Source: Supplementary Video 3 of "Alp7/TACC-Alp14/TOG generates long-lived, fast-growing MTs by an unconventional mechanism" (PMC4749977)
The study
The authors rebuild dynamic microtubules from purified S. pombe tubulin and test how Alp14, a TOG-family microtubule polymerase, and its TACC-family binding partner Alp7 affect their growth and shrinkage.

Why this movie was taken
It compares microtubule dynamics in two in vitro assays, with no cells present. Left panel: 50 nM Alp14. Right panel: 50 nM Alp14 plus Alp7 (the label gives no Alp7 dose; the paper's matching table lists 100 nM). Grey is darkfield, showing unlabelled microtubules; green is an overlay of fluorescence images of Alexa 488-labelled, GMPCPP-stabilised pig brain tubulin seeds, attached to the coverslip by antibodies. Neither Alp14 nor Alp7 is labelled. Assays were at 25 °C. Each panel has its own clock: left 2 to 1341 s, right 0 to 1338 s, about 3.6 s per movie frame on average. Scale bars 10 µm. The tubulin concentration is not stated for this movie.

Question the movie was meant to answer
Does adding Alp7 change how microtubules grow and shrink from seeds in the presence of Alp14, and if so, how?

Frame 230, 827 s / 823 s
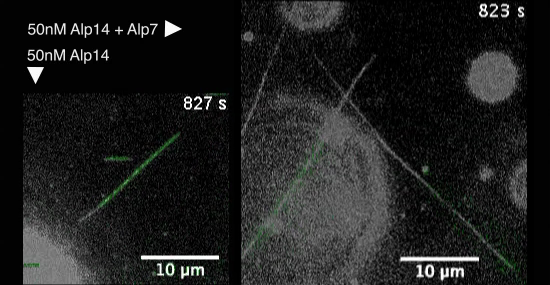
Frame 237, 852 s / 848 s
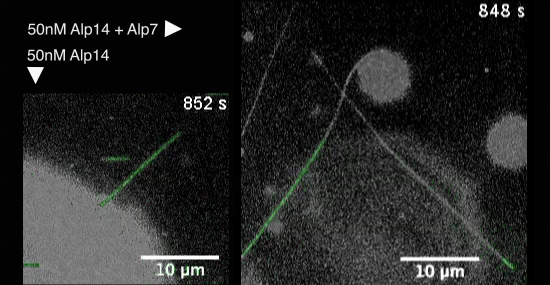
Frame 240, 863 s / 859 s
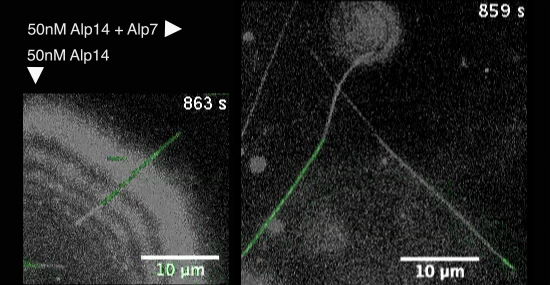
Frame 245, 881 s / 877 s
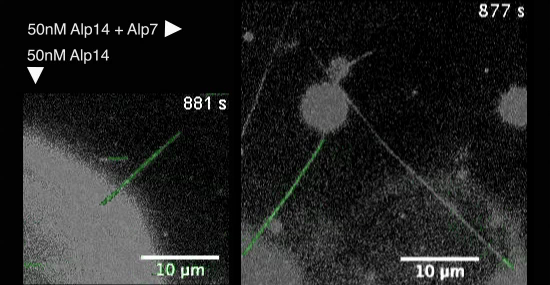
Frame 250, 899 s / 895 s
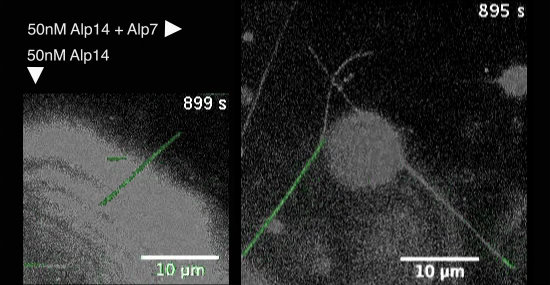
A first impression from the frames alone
A held tip keeps adding tubulin under load and buckles its own lattice for over four minutes. Seen: from about 825 to 1087 s the tip stays in place, about 12.7 µm from the seed end, while the contour grows from about 12.8 to 17 µm (near 1 µm/min), close to the rate when free. The lattice takes an S-shape with one inflection. The terminal segment turns from pointing away from the seed to lying sideways and slightly backward, as expected for a rod clamped at the seed and pinned, but free to rotate, at its tip. Established: buckling a microtubule of this length takes a force of order 1 pN for usual stiffness values, and load normally slows growth and promotes catastrophe. Inference: the Alp14/Alp7 tip either grows well under load or is tethered by something that still lets dimers in, such as end-bound Alp14/Alp7 stuck to glass. This resembles a kinetochore-like or cortical end attachment, but neither protein is labelled and the restraint may be non-specific.

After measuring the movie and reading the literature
Microtubule keeps growing from a stuck tip
In one event, a microtubule's growing end stayed fixed at one spot for over four minutes while the filament kept lengthening and bowed into an S, then sprang straight within about four seconds of starting to shrink; what held it is unknown.

What the movie cannot test. There is one event, no tubulin-only or Alp14-only control with comparably long microtubules, and no label on Alp14 or Alp7. Neither load tolerance nor the identity of the anchor can be settled here.

A growing end that is held but not stopped. On 1 of 3 long microtubules in the Alp14 + Alp7 panel, the plus end stops about 13 µm from its seed from frame 232 to 304, roughly 259 s. The held edge wanders by about 0.1-0.2 µm. The filament lengthens from 13.0 to about 17.1 µm at 1.00 µm/min and folds into an S. The seed end stays within 0.35 µm, so polymer was not fed from behind. Addition at or within about 0.4 µm of the held end is inferred; the profile shows no longer overhang.

Probably a swivel. From frame 264 the shape fits an elastic rod with little or no bending moment at its tip. In frames 250-258 a fit with an end moment is better, though floating blobs disturb those traces. Late on, the anchor also resists a sideways force of about 1 pN for a typical stiffness, which favours a bond or pocket over a smooth wall.

Load tolerance is not established. The axial load is of order 1 pN, and its early value depends on the model. Growth slowed by 20% (two methods) or 45% (a third) relative to the phase just before, within or near the range this microtubule shows when free. The paper reports episodic growth, and its catastrophe rates make four minutes of survival unremarkable.

Release coincides with shrinkage. Frame 304 is buckled; frame 305 is straight and already 2 µm shorter, and shortening continues at 38 µm/min. Which came first cannot be told at 3.6 s sampling. The first reader did not report this.

What held it is unknown. Nothing stands out at the site before the tip arrives, but injected spots show that a faint particle would be missed. A weak spot appears there just after release and is not seen later; it may be noise. Non-specific adhesion, perhaps helped by Alp14, is the modest explanation.

Place in the literature. I found no mention or plot of it in the parts of the paper read, including Figures 4-7. Buckling with a fixed tip and slower, steady growth was shown at fabricated barriers with EB3 and CLASP (PMC6035287). This is one new instance with a TOG-TACC pair on flat glass.

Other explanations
1. Seed or lattice sliding toward the tip (about 3%). Seed end moves at most 0.35 µm, and regrowth starts from the same seed end. No lattice marks.

2. Lateral pinning just behind the end (about 7%). The intensity profile drops to background within about 3 px (0.4 µm) of the tip, so a longer overhang is excluded but a shorter one is not. The end moment in frames 250-258 would fit brief lateral contact.

3. Passive obstacle or small particle (about 20%, raised on rechecking). Nothing is seen before arrival, but injected spots show that faint scatterers would be missed. The sideways force argues against a smooth wall only.

4. Flow or a passing blob bending the filament (about 3%). Blobs pass the tip in frames 231-241 and could have brought it to the glass, but the bend grows for minutes after they leave.

5. Pull from the crossing microtubule (about 2%). It stays essentially straight.

6. Tip moving in depth (about 5%). Not measurable in 2D; the planar fit argues against it.

7. Order of release and catastrophe. Not separable at 3.6 s. The faint post-release spot could be a remnant left behind, which would favour rupture first, or noise.

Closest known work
Nearest: PMC6035287 (CLASP, Dev Cell 2018; opened at passages). Same: seed-grown microtubules at fixed barriers, with buckling defined as continued growth while the end stays in place; growth slower than before contact but then constant; EB3 plus CLASP2α nearly abolishes catastrophes. Different: fabricated walls, brain tubulin, other proteins. Left as new: one instance with fission yeast tubulin, Alp14 and Alp7 on flat glass without a visible barrier, and release in the frame interval in which shrinkage begins.

PMC4790857 (Transient pinning and pulling; opened at passages). Says buckling of a growing filament with a pinned tip is established; its own result is dynein transport in cells.

PMC9701203 (Dis1; opened at passages). Anchored TOG protein at kinetochores or a chromosome arm; oligomerised Dis1 promotes shortening, Alp14 does not. No buckling in the passages seen.

Abstract only: PMC5201023, PMC7909949, PMC3277888. Nine searches found no report of an Alp14/Alp7 end held on glass while growing.

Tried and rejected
- Duplicated frames: none.
- Seed sliding: rejected within 0.35 µm.
- Drift: a fixed blob moves about 1 px during the event.
- Visible anchor particle: the first test had no working positive control, because the speck used was no brighter than background peaks. Redone with injected spots and a longer pre-arrival window: nothing before; a weak, non-persistent candidate after release. Unresolved.
- Plateau at frames 244-260: probably a tracing artefact from blobs; the second trace rises through it, slowly.
- Falling force: depends on assuming a hinge. With free end moment F/EI rises from 0.04 to about 0.07. The earlier figure of 1.8 pN axial at the start is not robust.
- Load dependence within the event: rates 1.09, 1.10, 0.89 µm/min; uninformative.
- Regrowth rate by 5-frame kymograph: failed (-4.74); not used.
- Other movies: no comparable event.

